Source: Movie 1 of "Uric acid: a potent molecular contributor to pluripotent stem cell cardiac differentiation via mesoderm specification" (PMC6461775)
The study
The authors add uric acid (UA) to chemically defined medium while human pluripotent stem cells are taken through a monolayer cardiac differentiation protocol (CHIR99021 on days 0-2, then Wnt-C59 from day 2, then basal medium), and compare cultures with and without UA.

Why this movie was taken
It is part of the basic description of living cultures differentiated with UA. The cells are most likely the NKX2-5-GFP human embryonic stem cell line, with UA most likely at 7.5 mg/dl; the caption confirms neither. The text cites the movie for around day 9 of differentiation; the exact day of recording is not given. It is a single greyscale transmitted-light view of an adherent culture, with no fluorescence shown, so the GFP reporter cannot be read. There is no untreated panel. Frame interval, playback speed and scale are not stated, and many of the file's frames are repeats.

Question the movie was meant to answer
How do the living cells in a UA-treated culture look and behave during the recording, and is this the same across the field?

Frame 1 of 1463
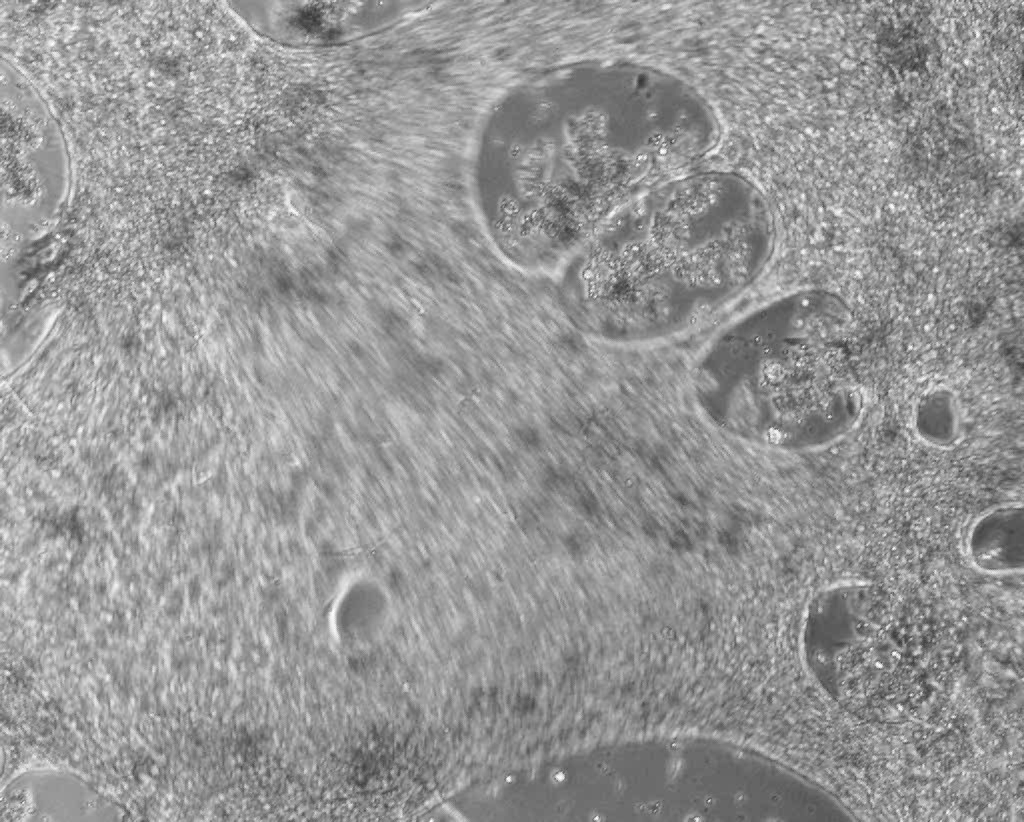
This is a confluent sheet of human pluripotent stem cell derivatives that has probably passed through mesoderm to early cardiomyocytes: CHIR99021 activates Wnt signalling to induce mesoderm, and Wnt-C59 then blocks Wnt secretion to favour cardiac fate. In cardiomyocytes generally, each action potential admits calcium, sarcomeres shorten, and gap junctions pass excitation to neighbours while adherens junctions transmit the pull. The movie can therefore test whether this uric acid-treated culture moves, whether it does so rhythmically, and whether all regions take part; without an untreated panel, it cannot show what uric acid changed.

At this moment the cells form a dense, probably multilayered tissue interrupted by rounded, smooth-rimmed gaps. The bright, curved rims suggest thickened edges under tension, as if the sheet had pulled back, while clumps of rounded cells and debris, probably dead or detached, remain inside several gaps. The tissue is not uniform: cells look granular and cobbled toward the periphery, but the broad central region carries streaks that sweep between the gaps. These could be elongated, aligned cells, or cells blurred by moving during exposure. One frame cannot separate the two, nor establish beating or cardiac identity.

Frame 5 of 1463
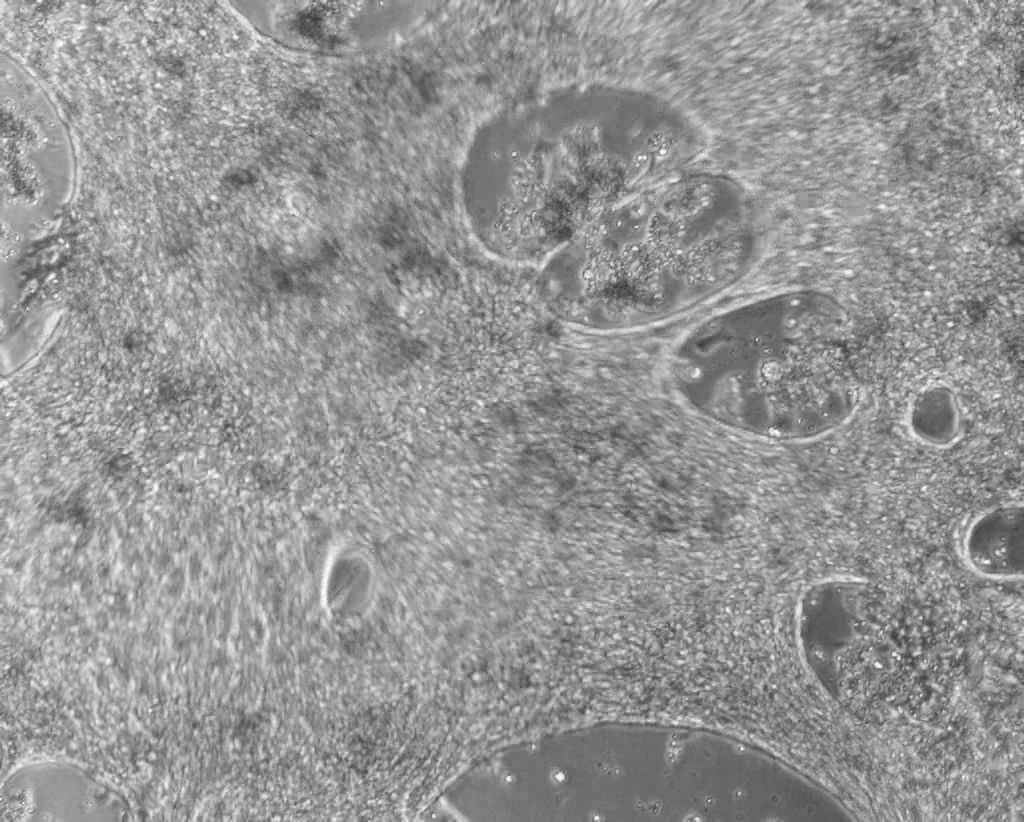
The tissue between the left-edge gaps and the paired gaps contracts, drawing its surroundings toward it. The left rim of the paired gaps slides that way and their upper edge drops, the neighbouring gap is pulled to a point on its central side, and the small gap below is carried up while it lengthens into a slit. The large gap at the bottom is also drawn upward, while the right periphery hardly moves. Debris inside the paired gaps stays almost in place, so the sheet is sliding over the dish rather than the whole view drifting.

The central streaks have largely given way to granular cells, so in the first frame they were mainly motion blur, not fixed alignment.

Such converging movement probably reflects actomyosin shortening in coupled cardiomyocytes, with the pull passed through cell junctions. Not all moving tissue is shortening: cells near the convergence draw closer together, whereas the tissue around the small gap and above the bottom gap is stretched as it is hauled upward. The right periphery may be non-contractile, better anchored, too far away, or activated at another time. Without relaxation and a repeat, rhythmic beating is not yet shown.

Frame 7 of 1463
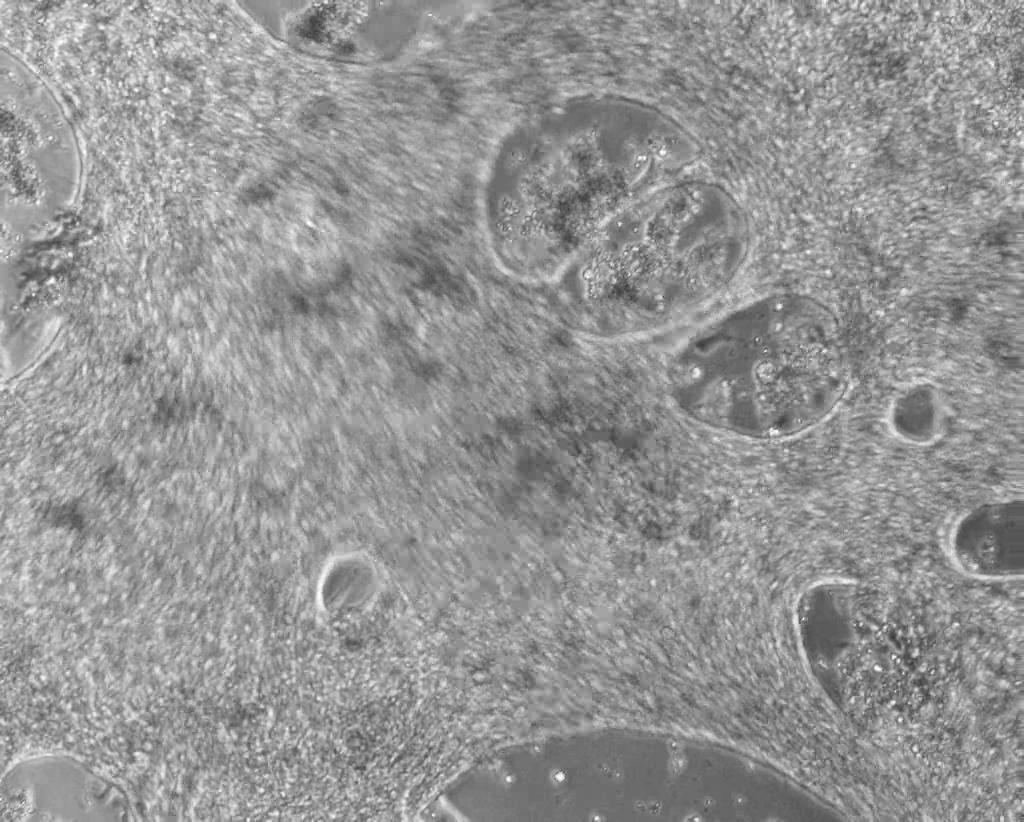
The tissue that shortened first is letting go while shortening passes on to its neighbours, so the sheet is not contracting in one synchronous step. Up and left of the centre, cells slide apart again, and the left rim of the paired gaps recoils away from them with its neighbouring cells smeared by motion, as expected if cardiomyocytes there are relaxing.

The lower tissue is a step behind. The small gap below is starting to widen from its slit but has not dropped, and the tissue around it and toward the bottom gap has gone from stretched to slightly compressed or less stretched, although the bottom gap's rim has begun to settle. Cells above the paired gaps also crowd together as the gaps' upper edge drops further, and the two gaps at the right periphery now begin to move inward.

Shortening has therefore probably moved outward from its first focus into a band through the paired gaps and the lower tissue. Conduction through gap junctions could do this, as could delayed passive pulling. Partial relaxation is now seen; a repeat, and thus rhythm, is not.

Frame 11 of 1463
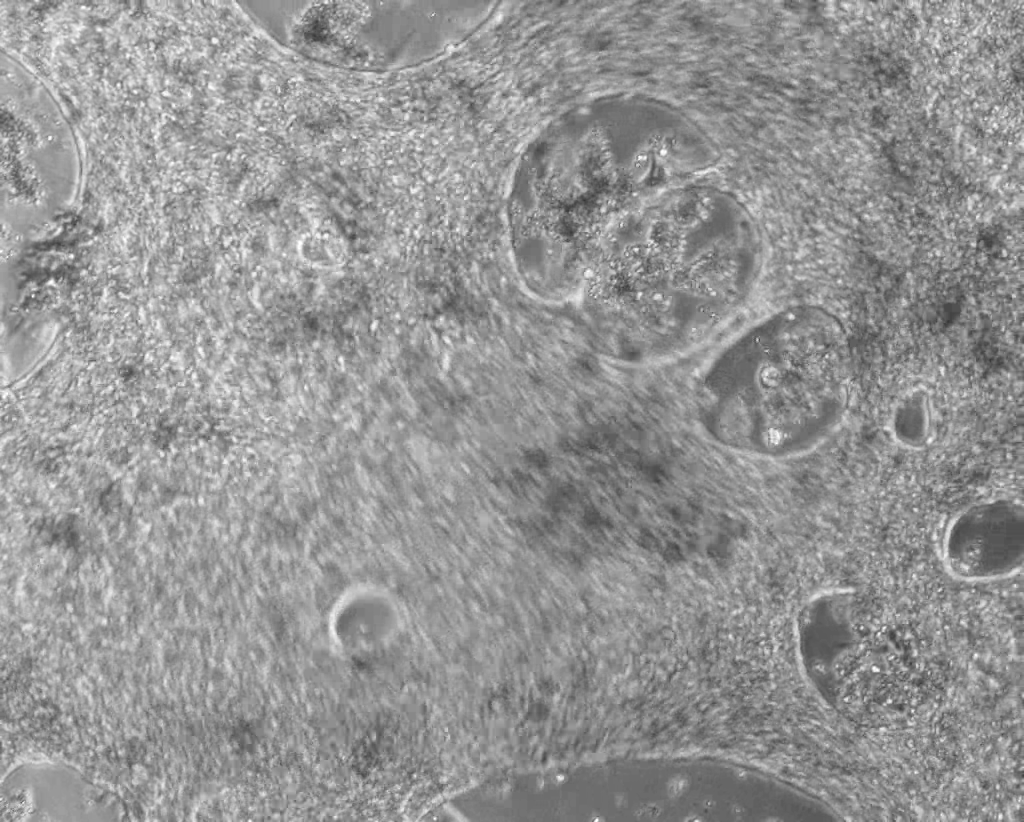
The central tissue keeps letting go, while the lower and right-hand tissue is probably still shortening. The small round gap drops and rounds further, the bottom gap's rim settles outward, and the neighbouring gap's pointed side retreats. The left and lower rims of the paired gaps also slide down and to the right, in line with the streaks in the moving cells. Tissue up and left of the centre is sharply granular again, so it has nearly stopped while the centre and lower tissue still move: relaxation seems to begin there and spread across.

Downward sliding is not all relaxation. The cells around the small gap lie closest together at about this time, and this tissue is now squashed along the direction in which it was stretched, so it probably shortens after the tissue above it. At the right periphery the smallest gap narrows and its larger neighbour shifts slightly inward as cells there crowd together. If cardiomyocytes in these regions are activated late, their pull would add to the recoil of stretched tissue; passive rebound alone could also explain it. Both fit mechanically coupled regions working out of phase, but neither reveals the electrical delay. No second contraction has begun in the centre, so rhythm remains unproven.

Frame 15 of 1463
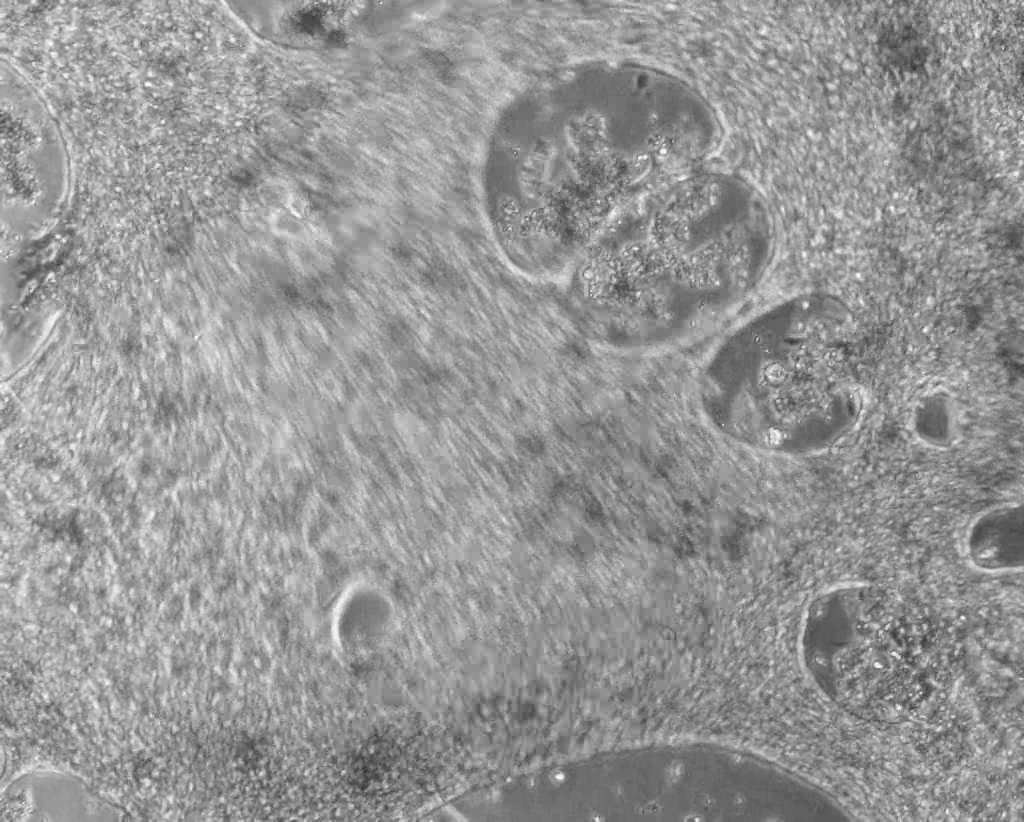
The upper-left tissue is shortening again after a brief rest, so this is probably the onset of a second beat. It drags the centre and lower tissue toward it: the small round gap had settled and now rises again, as does the rim of the bottom gap, and the cells between the left-edge and paired gaps are smeared up and to the left, with the tiny ring-like opening there travelling the same way. The central and lower cells are being spread apart as they slide, so they are probably stretched by their neighbours at this moment and have yet to shorten themselves.

Meanwhile the right side lets go: its smallest gap widens, its larger neighbour moves outward, and the upper rim of the paired gaps springs back. This supports late active shortening there, now ending, with adjoining regions in opposite phases, as delayed excitation among coupled cardiomyocytes could produce. However, recoil on the right may also help push tissue leftward, and the left-edge and top gaps shift away from the centre too, so the pull may partly arise beyond the view. One repeat is emerging; regular rhythm still needs more cycles.

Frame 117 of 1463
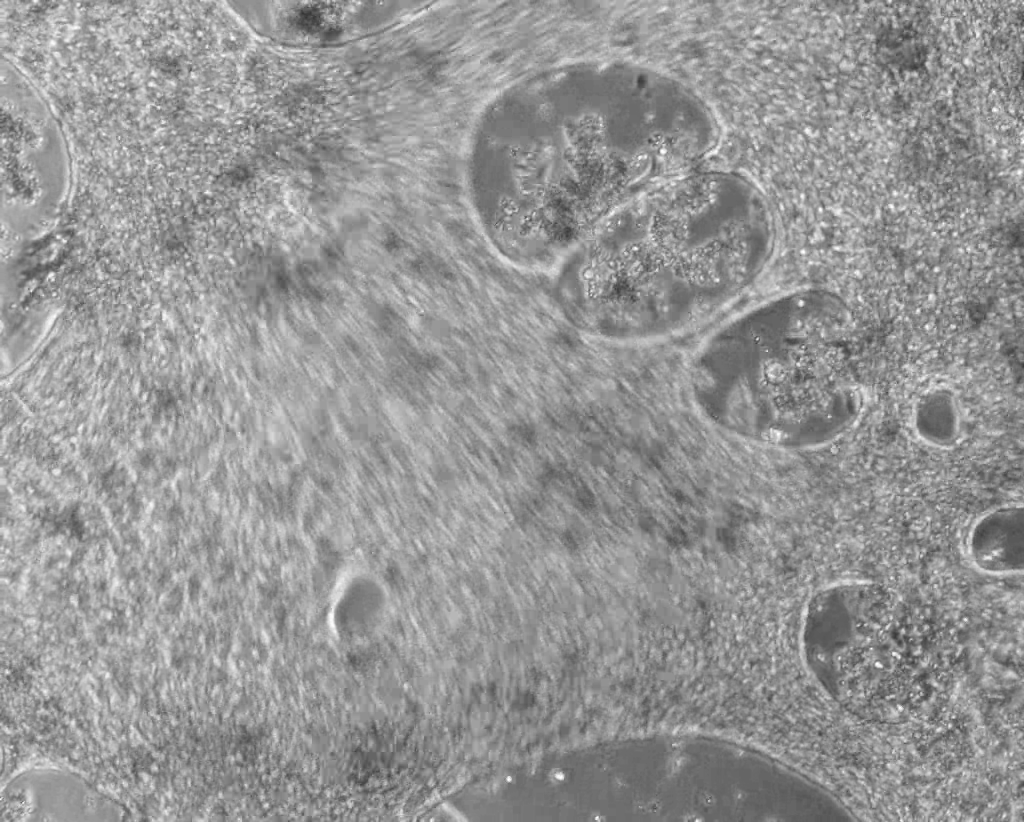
The tissue beats rhythmically, settling the question left open earlier. About eight beats have passed, one every 14 to 15 frames. In each, the upper-left and central cells are drawn up and left, followed by inward pull around the paired gaps and at the right periphery. As the right-edge gaps move outward again, the next central pull begins, as it does now. Because this order and lag persist, the regions are probably entrained by one source of excitation through gap junctions; independent pacemakers would tend to drift apart. Passive transmission of pull could still explain part of the lag.

The left rim of the paired gaps is pulled away and returns at similar speeds, and the time course of one rim mixes local shortening with tugging from neighbours that contract earlier or later. Calcium release and removal therefore cannot be timed from it. Gap outlines and the debris inside persist without tearing or lasting displacement, so junctions and attachments withstand the load. Such spontaneous rhythm strongly suggests functional cardiomyocytes, although not every moving cell need be contractile.

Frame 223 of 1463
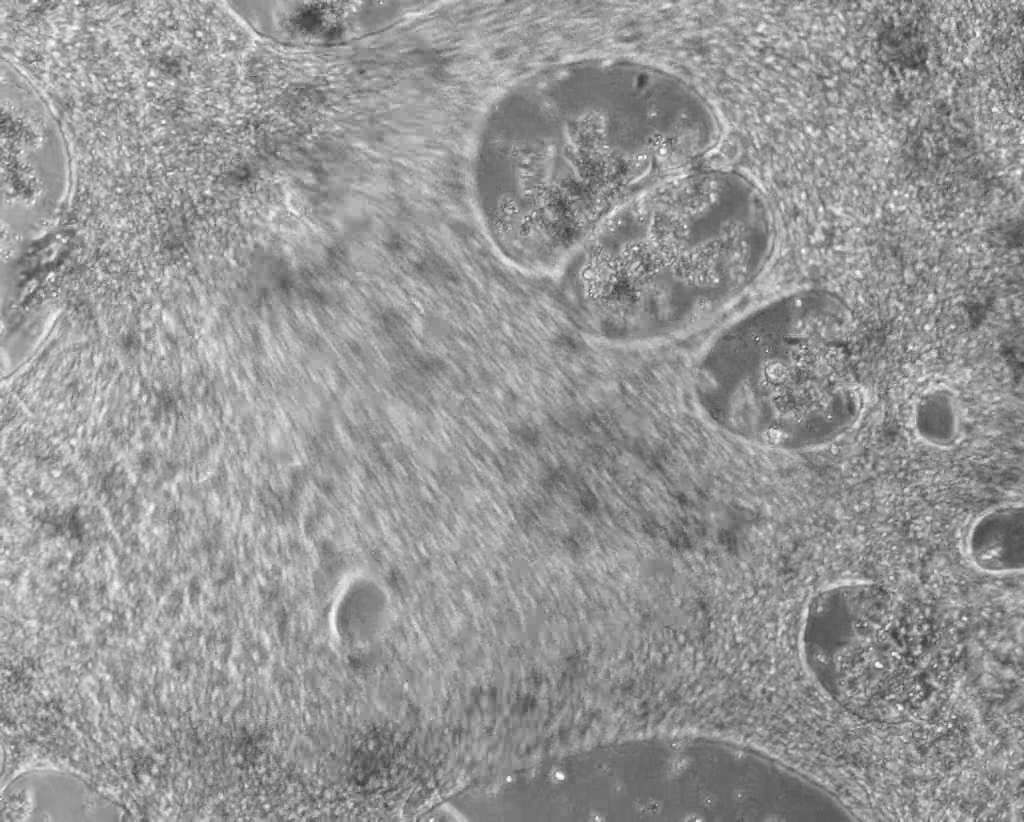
The cardiomyocyte sheet keeps beating in the same pattern, with no visible loss of coordination. The central tissue is still pulled up and to the left, the paired gaps and right periphery are drawn inward later, and the right lets go as the next central pull begins. Common pacing through gap junctions still fits best, although repeated frames in the file make this weaker evidence for endurance.

Two small openings separate shortening tissue from stretched tissue. At the strongest pull, the tiny ring-like opening in the upper-left tissue flattens, and the cells around it crowd together in both directions, covering roughly a fifth less area than their average over the beat; this tissue probably shortens actively. The small round gap below becomes an upright slit at about the same time, but the tissue around it is drawn out by roughly a tenth along the pull and only narrows across it. That slit therefore mostly records passive stretch, and the tissue around it shortens along the same axis only later, as the gap drops back and rounds. Squeezing by neighbouring tissue remains possible in both places. Gap outlines and trapped debris persist, indicating stable attachments.

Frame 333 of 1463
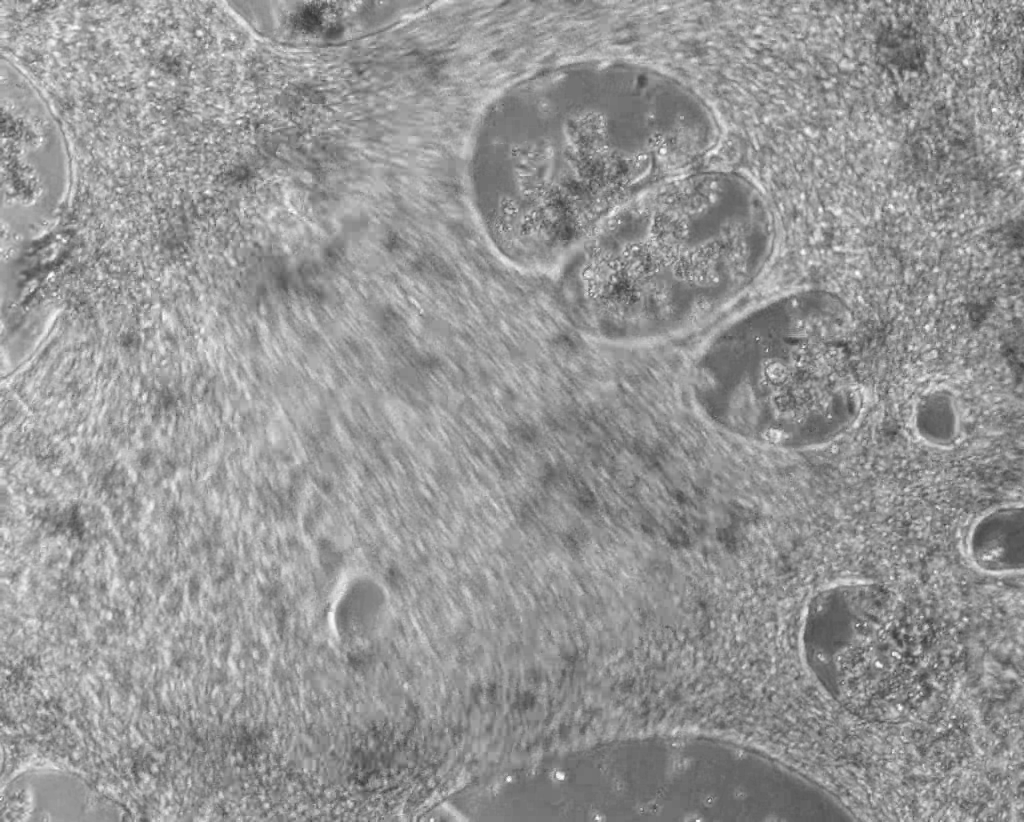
The cardiomyocyte sheet beats as before, and after many more cycles its resting architecture is essentially unchanged: the gaps keep their outlines and trapped debris, with no visible tearing or compaction. Successive pulls are still separated by about 14 to 16 frames, giving no sign of progressive slowing, although repeated frames make timing approximate.

The order within a beat now suggests where excitation enters. Cells in the upper-left tissue move first and have nearly stopped, looking sharply granular and crowded, while the centre is still sliding toward them, stretched and smeared by motion. Crowding then reaches the centre, the paired gaps and lower tissue, and last the right periphery, by which time the centre has let go. This sequence fits a pacemaking area at or beyond the upper left, with action potentials crossing gap junctions, but mechanical delay could mimic it and voltage is not shown.

The paired gaps lie between early and late regions: their upper edge is still high now, drops as their left rim nears its furthest point, and is lowest when the tissue above them crowds together in the second half of the beat, probably because both sides load it in turn.

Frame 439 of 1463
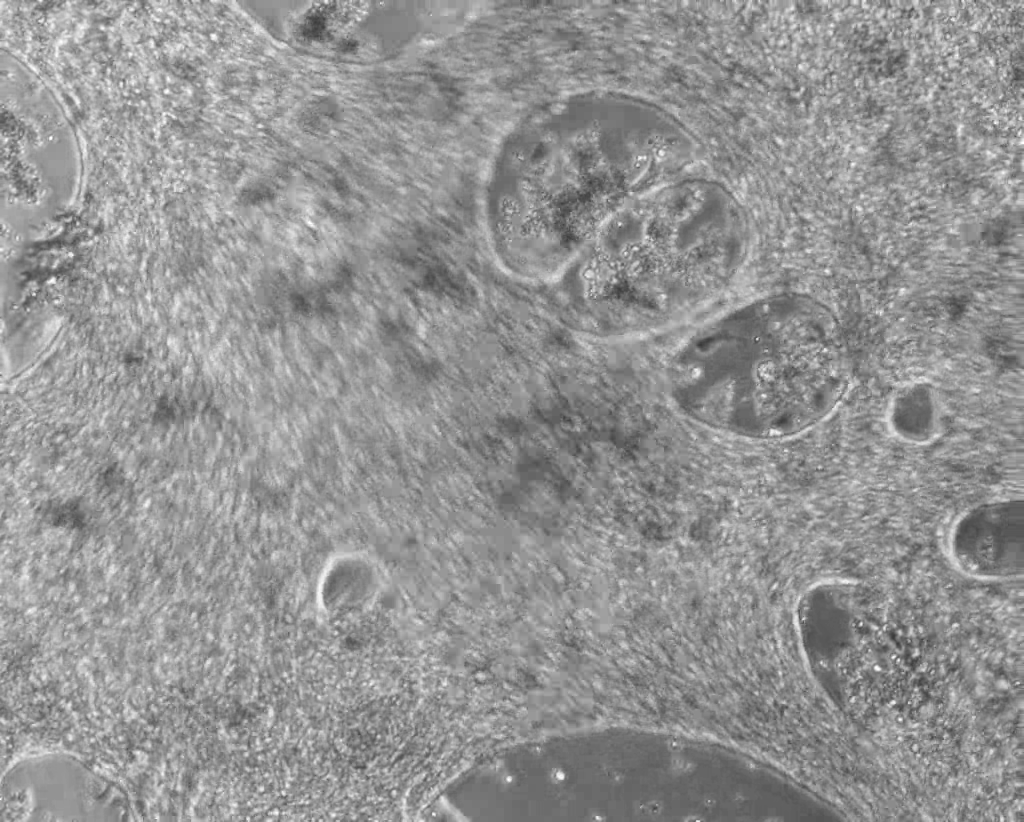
The cardiomyocyte sheet keeps its coordinated beat, with no visible loss of integrity: gap outlines return each cycle, trapped debris stays put, and beats recur at about the same frame spacing as at the start. This suggests that excitation, shortening and relaxation remain matched, although repeated frames limit any claim about endurance.

The sheet is now in its handover phase. The central tissue is past its strongest pull, its small gap reopening from a slit, while the right-periphery gaps are still being drawn inward and the upper edge of the paired gaps is low. Cells between the left edge and the paired gaps are smeared as they slide back down and to the right and spread apart, so relaxing tissue is probably being stretched by later-shortening neighbours.

The left-edge gaps move much less than the paired gaps, but the inner rim of the upper one is drawn toward the centre in this late phase, then retreats. Because the cells beside it are spreading apart at that time, this is probably passive dragging through junctions, and it does not show that the left edge contracts late.

